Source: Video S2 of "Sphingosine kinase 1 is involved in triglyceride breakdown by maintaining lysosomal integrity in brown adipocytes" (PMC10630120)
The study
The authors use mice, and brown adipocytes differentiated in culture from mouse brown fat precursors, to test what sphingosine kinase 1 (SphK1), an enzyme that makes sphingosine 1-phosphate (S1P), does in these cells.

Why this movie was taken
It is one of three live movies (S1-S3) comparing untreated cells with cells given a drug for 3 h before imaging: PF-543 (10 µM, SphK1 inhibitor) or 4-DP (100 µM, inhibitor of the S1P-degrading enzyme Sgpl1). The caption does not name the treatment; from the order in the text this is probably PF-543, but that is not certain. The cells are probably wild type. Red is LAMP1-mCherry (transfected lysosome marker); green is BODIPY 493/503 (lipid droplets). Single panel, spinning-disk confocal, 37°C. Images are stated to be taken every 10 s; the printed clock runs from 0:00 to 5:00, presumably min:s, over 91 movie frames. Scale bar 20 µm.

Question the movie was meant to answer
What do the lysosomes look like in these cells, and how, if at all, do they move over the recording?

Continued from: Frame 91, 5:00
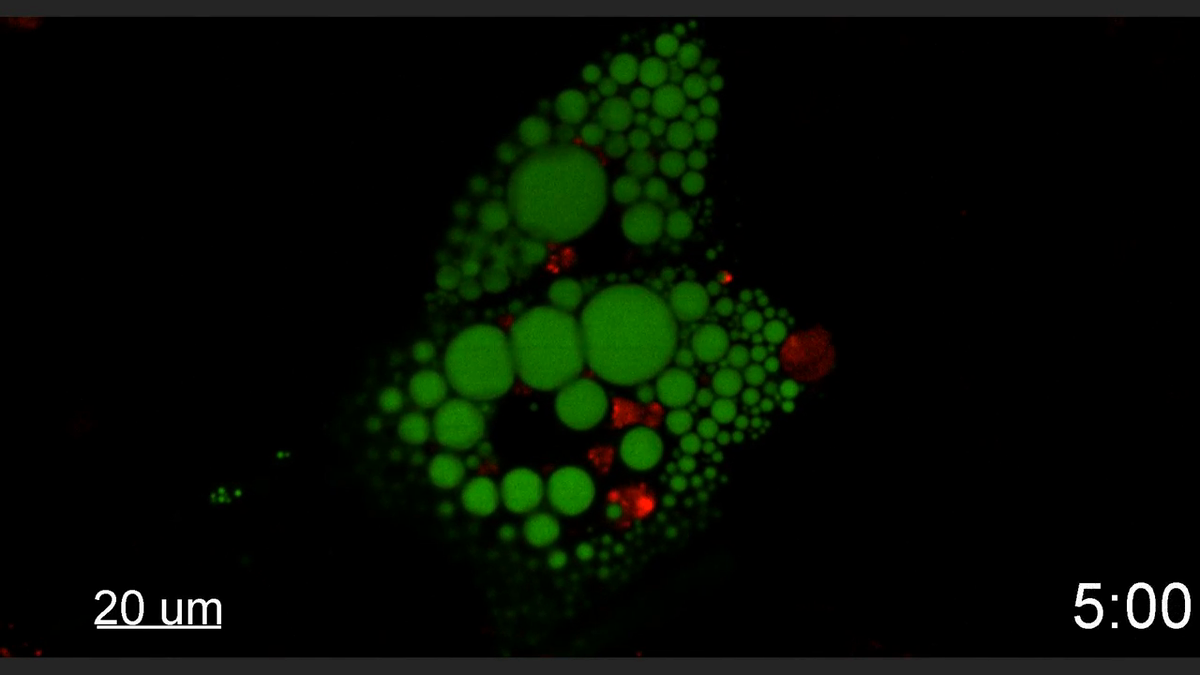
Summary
These two brown adipocytes store triglyceride in many droplets, from under a micrometre to about 15 µm across. Their lysosomes normally degrade endocytic, autophagic and some droplet-derived material, and convert sphingolipids to sphingosine, the substrate of SphK1. At 0:00, most LAMP1 signal already sits in clumps about 3–7 µm wide, wedged between droplets and, in the lower cell, mainly along one side of the probable nucleus. Some clumps are granular; two also hold a smoother body about 3 µm or more across. From 0:00 to 5:00 the clumps keep their places and outlines, without visible splitting, merging or departing carriers; the upper cell's clump drifts under a micrometre, largely with its cell. Small granules inside it repeatedly shift within about a micrometre, so they are probably caged or tethered. Three free objects are exceptions. A very dim LAMP1 spot travels about 2.7 µm outward and jumps back more than 2 µm within about 4 s (1:17–1:47), then fades from view by about 2:20. A dim lysosome near the lower cell's brightest clump creeps about 2 µm away from the nucleus by 3:20. A small lysosome–droplet pair at the lower cell's upper edge moves about 2.7 µm outward, mostly between 1:20 and 4:00, before it nearly stops. Droplets neither shrink nor coalesce; BODIPY and LAMP1 both fade at constant droplet size, indicating bleaching rather than lipolysis.

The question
The movie answers the descriptive question fairly clearly for these two cells: lysosomes are mostly gathered in irregular clumps and jostle locally, while the few free ones move a few micrometres at most. Short runs between exposures, dimmer lysosomes and movement out of focus could be missed. Whether a drug causes this is not answered by this movie alone. In companion movie S1, probably the untreated cells though its treatment is also not confirmed here, LAMP1 sits in many more, smaller and more scattered puncta (median about 1.5 µm against 2.7 µm here), and their pattern changes faster: the LAMP1 image after 5 min correlates with the first at about 0.5, against 0.77 here, where the large immobile edge body raises the value. Movie S3 resembles S1 in both measures. So these two cells do look different, in the direction of larger clumps and less movement, but one field of two cells, uneven transfection and an unconfirmed treatment cannot prove a drug effect. If this is PF-543, the difference is compatible with SphK1 loss promoting clustering; one possible route is that sphingosine releases lysosomal calcium (PMC4744193), and lysosomal calcium release can drive dynein-dependent clustering in other cells (PMC9670204).

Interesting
First, the small lysosome and droplet sit side by side from 0:00 and stay together with centres 0.7–0.9 µm apart while the pair tilts and moves (0:00–5:00). This could be a tethered contact or early lipophagy; I am moderately confident of association, not of lipid transfer. Super-resolution imaging or correlative electron microscopy, plus a fluorescent fatty-acid chase, would test it.

Second, a free LAMP1 spot makes a fast, reversing excursion while the clumps stay fixed. Motors may still work, with the clumps held by tethers, droplets or a microtubule-organising centre; I am moderately confident that the spot is one moving carrier, because it is faint. Faster imaging with labelled microtubules and centrosome, with nocodazole, dynein inhibition and droplet-poor cells, would separate these.

Third, the rounded LAMP1-positive body, about 9 µm across, lacks obvious BODIPY and stays at the cell edge throughout. Similar filled bodies appear in movies S1 and S3, so it is probably not specific to this treatment. A cell fragment, stable bleb or extruded lysosomal material is possible; I have low confidence in its identity. A membrane dye, annexin V, an acidity probe and z-stacks would show whether it is connected, dying or acidic.

